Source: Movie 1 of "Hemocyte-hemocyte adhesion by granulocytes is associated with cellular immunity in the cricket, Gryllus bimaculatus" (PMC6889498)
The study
The authors collect hemolymph from crickets, keep the hemocytes in short-term culture in Schneider's insect medium with serum at 25 °C, and film live cells exposed to bacteria or beads to study cellular immune responses.

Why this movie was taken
It shows a mixed population of hemocytes cultured with E. coli K12. Companion movies show hemocytes with Sephadex beads, with small latex beads, or alone. This is a single-panel, greyscale, transmitted-light view with no fluorescent marker, so individual hemocyte types and bacteria are not labelled. The file order and the absence of obvious large beads fit the E. coli movie. The paper gives time in minutes post-inoculation, but no clock or scale bar is visible in the two frames seen, and the frame interval and total duration are not stated. Many frames are repeats (about 480 distinct of 2880).

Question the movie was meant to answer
How do the shape, movement and arrangement of cultured hemocytes change, if at all, over time in the presence of bacteria?

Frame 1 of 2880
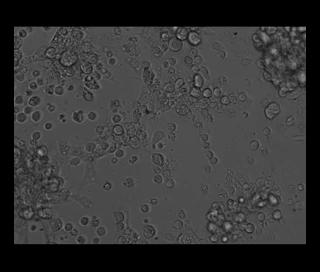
These are cricket hemocytes, the circulating cells that carry out much of an insect's cellular immunity, here settled in culture with E. coli. In other insects, granular cells and plasmatocytes recognise microbial surface sugars directly or through plasma proteins. They then attach, spread by actin-driven protrusion, engulf single bacteria, or release sticky granule contents that bind bacteria and hemocytes into nodules, which may later melanise. The film asks whether these cells change shape, move or gather over time when bacteria are present.

The population is already in mixed states. Many cells remain small, smooth and rounded, singly or in short chains, so they are probably weakly attached or not yet activated. Others are larger and packed with granules, and a few have flattened into thin, faint sheets or tapered shapes, which shows adhesion to the substrate. Several dense, multilayered aggregates have also formed, with looser groups of rounded and spread cells between them. They resemble nodules, but drawing hemolymph can itself trigger clotting and clumping, so this frame alone cannot credit them to E. coli. Individual bacteria are not clearly resolved, and granules or cell fragments could look similar, so phagocytosis cannot be judged yet. Knobbly, lobed cells may be degranulating, blebbing or dying.

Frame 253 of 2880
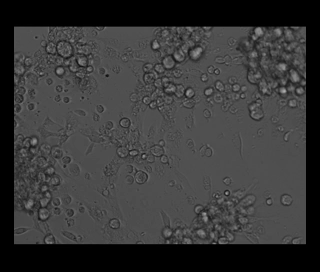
More hemocytes have committed to adhesion and are crawling. Flat, pointed or spindle-shaped cells now lie where rounded cells dominated, especially beside the left aggregate, and elongated cells radiate from the lower-right one. This probably reflects integrin-based attachment with actin pushing the edge outward, as in other insects' plasmatocytes and granular cells.

The population is also sorting into clusters. Loose chains in the centre have broken up, while rounded cells have gathered under the enlarging upper-central group, leaving clearer ground between clusters. Crawling cells pulling on attached neighbours could do this, though drift of loosely held cells may contribute.

The large lobed cell near the upper-right aggregate repeatedly notches, pinches and broadens, then ends knobbly and close to that aggregate. Such reshaping suggests active cortical contraction, although tumbling or several joined cells could look similar. Bacterial uptake is still unresolved, and without the hemocyte-only culture, spreading and clustering cannot be credited to E. coli.

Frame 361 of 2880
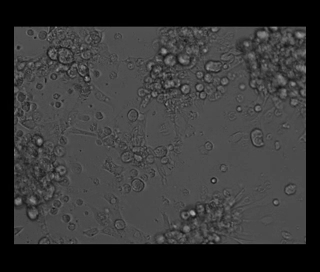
Large hemocytes are now moving between clusters as well as into them. The lobed cell beside the upper-right aggregate moves steadily away into open ground, smoothing from knobbly to oblong and then bean-shaped. This corrects my earlier suggestion that it was joining. A small round cell stays behind near the aggregate, so part of the knobbly outline was probably an attached neighbour. A second large cell leaves the upper-central group toward that same aggregate, lengthening as it goes. Repeated reshaping with net travel suggests contractile, weakly adherent migration, though fluid drift could help.

Below the upper-right aggregate, the thin spindle cell broadens, shortens and shifts, then flattens faintly, as expected of a crawling cell cycling through protrusion and retraction. Fine processes now emerge from that aggregate's lower edge, and more radiate from the lower-right one, so marginal cells are probably spreading outward while anchored in the cluster. No bacterial engulfment is resolved, nor any obvious darkening that would suggest melanisation.

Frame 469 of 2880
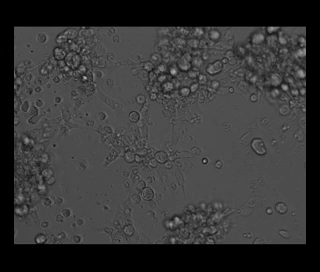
The clusters are now pulling themselves tighter rather than simply recruiting crawlers. In the upper-central group, rounded cells that sat loosely along its right and lower edge are drawn into a denser mass. The upper-left group closes up, and the left aggregate withdraws its edge from the open ground. The fan of processes on the lower-right aggregate thins to a few strands as that aggregate becomes rounder, so the outward spreading I described was partly reversible. Groups moving in different directions argue against simple field drift. Actomyosin tension through cell-cell contacts probably drives this compaction.

Between clusters, stretched cells now link the central chain to the upper-central group and extend from it toward its neighbours, perhaps transmitting tension. Small round cells shift gradually toward clusters, pulled by fine processes or carried by fluid.

Both large cells have stalled: the bean-shaped one changes outline nearly in place, and the other pivots beside a small round partner. Bacterial uptake remains unresolved.

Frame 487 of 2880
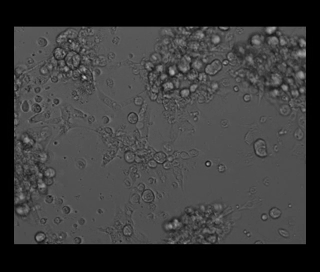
Individual cells at the cluster margins are changing how they attach, and the clusters themselves barely move. Between the upper-left and left aggregates, a hooked cell touching a rounded one straightens into a spindle while the rounded cell separates cleanly, so what looked like one folded outline was two cells. Beside them, the star-shaped flat cell's neighbour goes from a faint sheet to a sharply tapered body late in the interval, probably by polarising and thickening, though a slight focal shift could sharpen it. The concave arc from the star-shaped cell to the central chain persists, consistent with an edge held under tension between anchor points.

Links are also being remodelled. The stretched cell at the chain's right end rounds into bead-like bodies, while the upper-right aggregate extends a pointed process from its lower edge. The bean-shaped cell becomes faintly two-lobed beside a thin sheet with a newly curved edge, and the other large cell notches at its waist. Both reshape with little travel, as before; neither shows division. Bacterial uptake remains unresolved.

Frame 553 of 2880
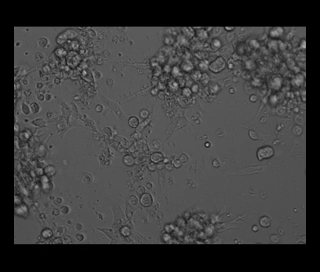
Adhesive contacts are being rapidly lost and rebuilt. The bean-shaped cell moves away from the thin sheet beside it, briefly drawing out a pointed end on the side facing away from the sheet, before turning crosswise. The point lies toward its travel as it leaves, so it is not a stretched rear; it could be a blunt protrusion or a turned outline. At the same time the sheet collapses into a compact leaf-shaped cell, showing that spreading is reversible, probably through loss of adhesion and actomyosin contraction. A small loose round cell moves the opposite way nearby, so a shared current is unlikely to explain both.

At the upper-right aggregate, the pointed process thickens into a spindle with a bulging body, so a hemocyte is probably emerging, though still anchored there. Below the bean-shaped cell, a long flat cell becomes visible, presumably newly stretched, though a focal change could help reveal it.

The upper-central group draws in its left edge and shows straighter strands there, while the stretched link to the central chain shortens, consistent with contractile tension. The lower-right aggregate again bears stronger spikes. Bacterial uptake remains unresolved.

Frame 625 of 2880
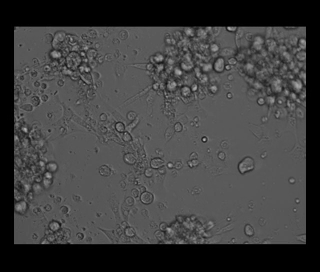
Spread and contracted states are proving interchangeable within single hemocytes. The leaf-shaped cell below the upper-right aggregate keeps its compact outline for most of the interval, then flattens abruptly into a faint, angular sheet, so its earlier collapse was not detachment or death. Probably actin-driven spreading renewed its adhesions. Nearby, the long flat cell does the reverse, shortening into a faint granular patch.

The spindle I thought was emerging from that aggregate instead lengthens briefly, then its body merges back into the margin and its process thins and shortens, as if the cell probed and withdrew. Farther along the same edge, a long process ending in a thin sheet becomes visible, so outward spreading continues elsewhere.

The bean-shaped cell crawls or drifts farther into open ground with a notched edge, while a small round cell nearby moves the opposite way. The other large cell stretches, then rounds in place. The lower-right aggregate's spikes fade again. Bacterial uptake remains unresolved.

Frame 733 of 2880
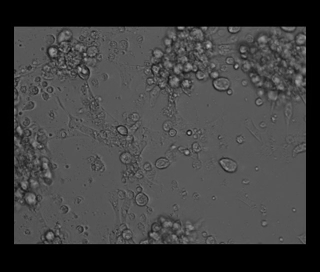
Hemocytes at the cluster margins are exchanging protrusions for new anchors. The upper-central group loses the long, straight spikes on its left edge as that border draws in, so those processes probably retracted under actomyosin tension. Meanwhile a marginal cell of the upper-left aggregate tapers, and a thin strand now runs from it along a granular trail toward the central chain. This fits a cell stretched between two anchor points.

The second large cell, long stalled between the two upper clusters, slips out of the gap and rounds the margin of the upper-central group, its outline turning as it goes. Release from its small neighbours probably freed it. The bean-shaped cell travels toward the central chain, then slows with a pointed end. A small cell above it moves the opposite way and becomes ruffled, so uniform flow is not the cause.

The leaf-shaped cell narrows from an angular sheet to a thin spindle, staying put. Left of the chain, a smooth round cell turns knobbly and stays so; degranulation, blebbing or spreading could explain this. Bacterial uptake remains unresolved.

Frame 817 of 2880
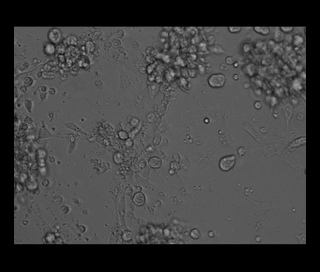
The tether between the upper-left aggregate and the central chain gives way, and both ends recoil. The granular trail along it first bunches up, then joins the chain as a compact patch. At about the same time, the tapered marginal cell rounds back into its aggregate. Simultaneous retraction supports the strand having been under tension; probably its adhesions failed and actomyosin contraction drew in both sides.

The star-shaped cell holds its long processes until late, then loses them, leaving shorter bodies along a straighter link to the left aggregate. Meanwhile the granular tail below the upper-central group lengthens toward the chain, so connections are being replaced as well as lost. A fine process from that group's corner extends and then fades, like a transient probe.

The leaf-shaped cell broadens again. The second large cell separates from its small partner but barely travels, while the bean-shaped cell turns nearly in place. Bacterial uptake remains unresolved.

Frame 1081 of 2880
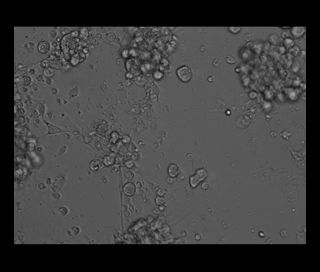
The hemocyte network is shortening and being rewired. The central chain draws into a compact cluster, while its granular tail to the upper-central group tightens into a narrow cord, then loosens into a flat trail. Meanwhile, beads of rounded cells line up toward the lower aggregate. This link later thins out, but a straight, taut-looking strand remains beside it. Probably actomyosin tension gathers cells until adhesions slip, and new contacts replace the old.

On the left, one anchor is exchanged for another. The star-shaped cell, already a spindle, breaks from the central chain early: its outer part shrinks abruptly into a small angular cell that moves clear, while the chain-side end draws back. A separate, triangular flat cell on the left aggregate's margin then sharpens its corners and stretches toward the chain, restoring a link there.

At the upper-right aggregate's lower edge, a process thickens into a stout projection, then fans out and shortens. The faint granular patch in open ground crawls up to this edge and becomes a clear, flat oval cell, so it was probably a living, spread hemocyte.

The upper-left aggregate gains a smooth, continuous border, from tight compaction or a cell wrapping it. The bean-shaped cell approaches the central cluster and pinches into two lobes, without separating; a rounded cell leaves that cluster toward it. Bacterial uptake remains unresolved.

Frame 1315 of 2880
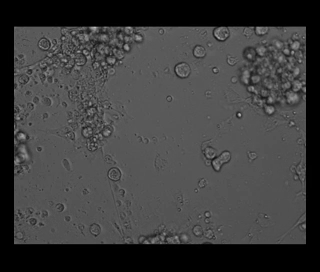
The contracting network is now fusing hemocyte clusters. The upper-left and upper-central aggregates close their gap early and merge into one mass, so the smooth border I noted on the former was transient. The central cluster is then drawn up toward them, and its cord thickens into a broad granular column. The lower and left aggregates meanwhile recede toward the field edges. Such converging and opposing movements fit actomyosin tension through cell-cell contacts, although slow drift may add to them.

The triangular cell beside the left aggregate shows how a neighbour may be incorporated without crawling in. It loses its left-hand anchors and narrows to a spindle, but its far tip stays almost fixed while the central cluster shifts nearly two large-cell diameters and comes up against it. Its remaining anchor probably held until contact; it ends at the cluster's margin, still trailing a thin process. The beaded link to the lower aggregate disappears early, but the straight strand beside it persists, tilting as its upper end moves.

The rounded cell that left the cluster reaches the bean-shaped cell and stays attached. That cell remains two-lobed, without division. The flat oval cell disappears among thin sheets and processes, probably by respreading. Bacterial uptake remains unresolved.

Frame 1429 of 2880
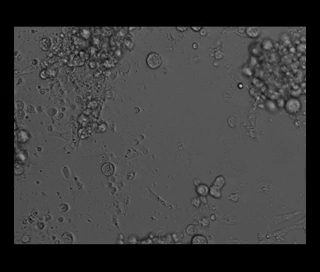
Tension is being released in the network, and flattened hemocytes are re-forming elsewhere. The long straight strand below the central cluster disappears mid-interval. The round cell beside it shifts abruptly up and sideways while a nearby oval cell does not follow, consistent with a lost anchor. The cluster keeps rising gradually toward the merged mass. Later the strand from that mass toward the left edge also breaks up, leaving a shorter process and a compact marginal cell, probably through adhesion failure and retraction.

At the upper-right aggregate, the fine strands and thin sheets give way to one stout tapered process, which then flattens and thins, so outward probing remains transient. In open ground, a faint granular patch narrows into a sharp spindle, suggesting polarisation of a spread cell.

The bean-shaped cell pivots around its attached partner as both move downward, and small cells gather on the partner. Its waist deepens, but the lobes stay joined. Bacterial uptake remains unresolved.

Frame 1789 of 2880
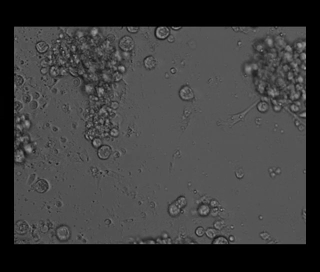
The merged mass is consolidating in three dimensions, while large free hemocytes come to its margins. The broad granular zone joining it to the central cluster narrows into a dense column, which probably reflects actomyosin tension packing cells together. Its darker, blurred core is better explained by stacked cells than by melanisation. Fine processes appear at the column's tip, then withdraw. Late on, a large round cell appears at that tip within a few frames, without any visible approach across the open ground; it probably settled from above or slipped out from beneath the column. Another large cell does travel across the field to dock at the mass's right margin, and one from near the upper-right aggregate follows. The round cell below the column drifts the other way, so one uniform current cannot explain all this; crawling, weak tethers or local flow could.

At the upper-right aggregate, the tapered process forks, then persists as a longer arm with a fan-like end, so outward spreading is not always brief. In open ground, a long thin cell stretches, then gives way to separate patches.

The bean-shaped cell rotates around its partner and then detaches, still two-lobed, so their attachment was reversible. Bacterial uptake remains unresolved.

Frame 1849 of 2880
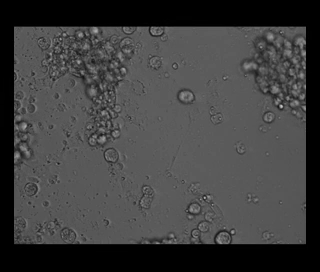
Tethers are failing again, and one has released a hemocyte. At the upper-right aggregate, the forked arm thins, then breaks from the margin early. Its fan-like end draws into a small, angular cell that stays in open ground, so the arm I described was a whole spread cell stretched from an anchor. This abrupt recoil fits adhesion failure followed by actomyosin contraction. The neighbouring round cell then leaves that margin too.

The merged mass briefly regains a link to the left aggregate: a spindle lengthens into a fine strand between them, which soon vanishes and leaves only a pointed process. The large round cell at the column's tip also separates, so its docking was transient, while smaller cells there pack into the tip.

The two-lobed cell, freed from its partner, travels steadily away and flattens, still undivided. The large cell in open ground moves out and back with little net travel, weakening my reading that it was heading for the mass. A thin, straight process reappears below it. Bacterial uptake remains unresolved.

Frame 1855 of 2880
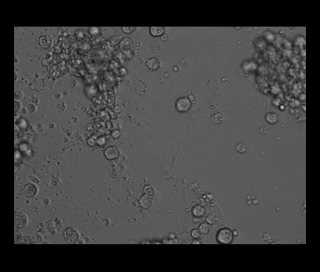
Anchored and loose hemocytes behave differently over this very short step: the clusters and their column hold almost still, while free cells shift and turn. The large cell in open ground moves by more than half its own diameter, mainly alongside the column rather than toward it. It goes from oval, bright and blurred to rounder, with its granules clearer and a small lobed body now showing at its margin. It probably rolled or settled toward the plane of focus, since so quick a move by an otherwise unanchored cell need not be active crawling or contraction. The small body may have been hidden by it, or be the one no longer visible beside the angular cell nearby, so new adhesion is not established.

Right of the merged mass, the beaded round cell becomes angular and scalloped, suggesting cortical reshaping or turning. The round cell below the column edges back toward its tip without clearly docking. The two-lobed cell barely moves, and the thin straight process persists, so it remains anchored. Bacterial uptake remains unresolved.

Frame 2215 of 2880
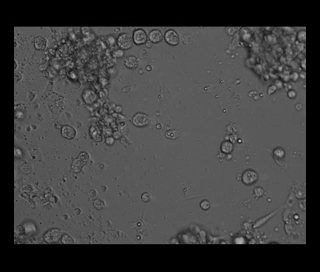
The column first recoils toward the merged mass, then is drawn out into a neck. Early on, a thin spread cell stretches from the column's tip to the substrate, thins and lets go. Soon afterwards the column's lower half jerks up and sideways by most of a large-cell diameter, while the upper mass hardly moves. This fits loss of a lower anchor followed by actomyosin recoil, though the delay leaves the link unproven. The tip then rounds into a separate lobe and moves away again, while the upper part thins to a neck crossed by straight strands, as expected if cohesive cells pull toward opposite ends. So the consolidation I described is partly reversed.

A large granular hemocyte beside the neck comes into focus and stays attached. On the mass's left edge, a fine strand gives way to a broader process with a branched, granular foot, probably a marginal cell renewing its adhesion.

The large cell from open ground docks at the column's tip, then separates, so contact does not mean capture. The two-lobed cell bends sharply while travelling left, but remains joined.

Fine processes fan out near the upper-right aggregate, then mostly vanish, while spindle and sheet-like cells appear near the lower aggregate as it rises. Several free cells also rise together, so flow may contribute. Bacterial uptake remains unresolved.

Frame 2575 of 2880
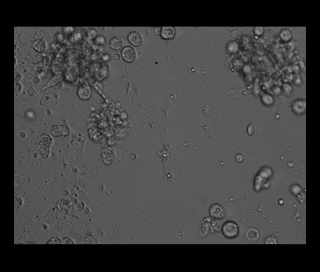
A spread hemocyte appears to reel a small cluster into the upper-right aggregate. A thin, stretched cell in open ground first links up with the large round cell and its granular neighbours, then widens into a branched sheet that reaches toward the aggregate. The cluster compacts and advances in two bursts: an early run of roughly three large-cell diameters stops short of the margin, then, after a pause, a shorter jump brings it in behind a fan of processes. It is no longer separate afterwards, so it has probably merged. A nearby teardrop-shaped cell barely shifts during both bursts, which argues against flow and favours actomyosin contraction of an adherent bridge. A new fan of processes later appears at the same edge.

The neck of the merged mass thins early to one beaded stalk, then persists, so a few adhesive cells can hold the lobe. The large cell that had left the lobe's tip slides around its margin and returns there. A star-shaped cell in open ground moves upward and lengthens its processes.

The two-lobed cell becomes a granular oblong without separating, further weakening division. The lower aggregate leaves view, possibly by drift. Bacterial uptake remains unresolved.

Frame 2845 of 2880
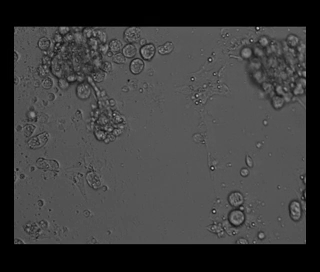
Spread hemocytes are building a new adhesive bridge across open ground while the older aggregates hold together. The star-shaped cell elongates, then flat cells link into a bent, beaded strand. This splits into a granular patch and a lower cell, which later reconnect through a long, thin process. The patch ends as a broad, branched sheet, so anchors are probably reset by repeated actin-driven spreading and contraction. The small refractile beads on it could be vesicles, granules or debris, so they do not demonstrate bacterial uptake.

The fan on the upper-right aggregate retracts early, leaving a compact margin and later a short stub elsewhere. The merged mass keeps its neck, but the large cell leaves the lobe's tip late and probably settles beside a spread cell below. Rounded cells gather along the mass's right side. Two oblong cells pass side by side, then part without fusing.

Clustering thus stays dynamic to the end, with no obvious melanisation; its dependence on E. coli still needs the hemocyte-only control.

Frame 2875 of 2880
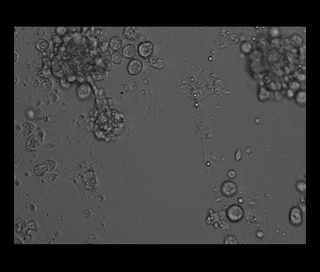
The network is still exchanging anchors as the film ends. The upper-right aggregate loses the fine strand at its lower edge early. Its lower margin then swings left and its left-hand round cell rises, as if the whole mass turned after a tether failed. A large round cell joins the lower edge from outside the view. The short stub on its upper-left side also comes free of the margin and is drawn, shrinking, to a flat granular cell beside it, so it was probably this neighbour's process and another released anchor.

The bridge in open ground tightens. Its broad sheet becomes a more spiky, granular patch, and the rounded cell along its stalk merges into a thin strand, probably by stretching. The oblong cell below the lobe flattens abruptly at the end into an angular granular patch, supporting active respreading.

Near the lower edge, two touching round cells part, so their contact was not firm adhesion. Several small neighbours shift the same way, which suggests flow helped. The merged mass keeps its neck. Bacterial uptake and melanisation are never clearly resolved.

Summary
Hemocytes attach, spread, contract and cling to one another; probably actin-driven protrusion and actomyosin tension, acting through adhesions to substrate and neighbours, drive this. No clock is shown, so times are frame numbers. At frame 1, small rounded cells, short chains and a few spread cells lay among aggregates. By 253 more cells had flattened or become spindle-shaped, and by 469–553 the upper-central group was dense, with clearer ground around it. From 553 to 1081, spread cells collapsed and respread, tethers formed and failed, and the central chain drew into a cluster. By 1315 the upper-left and upper-central aggregates had merged; the central cluster then joined them as a column, dense by 1789–1855. Around 1950 the column recoiled toward the mass, and by 2215 it had been drawn out into a neck holding a rounded lobe, which persisted to 2875. Between about 2380 and 2480 a spread cell apparently reeled a small cluster into the upper-right aggregate in two bursts. A branched sheet and long strand bridged open ground at the end. Free cells also drifted, so flow contributed to some movements.

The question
The movie partly answers it. Hemocyte shape, movement and arrangement clearly change: cells alternate between rounded, spindle and sheet-like forms (553–625, 1429, 2845–2875), some travel between clusters (361, 733), and scattered cells and chains give way to fewer, larger masses with open ground between them (compare 1, 553, 1081, 1855 and 2875). The cell-bearing area of the view falls by roughly a third, partly because aggregates at the edges move out of view. Clustering is not one-way, as the column's necking by 2215 shows. The movie cannot show that bacteria cause any of this: bacteria are not resolved and uptake is never demonstrated. The companion films argue for caution. Hemocytes also spread, round up and gather in the film with neither large nor small beads visible, by elimination the hemocyte-only culture, and they form large masses with small latex beads. The bead-free culture is far sparser, so it does not tell whether E. coli makes clustering faster or larger; density-matched cultures are needed. Focus changes and drift also limit single-cell tracking and counts.

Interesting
First, tethers fail with recoil: a strand's two ends withdraw together (before 817), and spread cells break from the central chain (about 840) and from an aggregate (before 1849), shrinking abruptly. Spread cells may thus act as load-bearing links that assemble clusters. I am moderately confident; laser cutting, myosin inhibition and traction-force imaging would test this.

Second, the merged mass thins to a beaded stalk without losing its lobe (2215–2875), suggesting strong cell-cell cohesion or a clot-like matrix. The necking is clear, its cause uncertain. Matrix and actin staining, or breaking the stalk with a micropipette, could distinguish these.

Third, several large granular cells touch clusters without being incorporated (1849, 2215, 2575), and a two-lobed cell releases its partner (1789), then stays undivided. They may be a weakly adhesive hemocyte type, or damaged or overlapping cells. My confidence is low to moderate. Lineage markers, nuclear and membrane dyes, viability staining and adhesion assays would help.

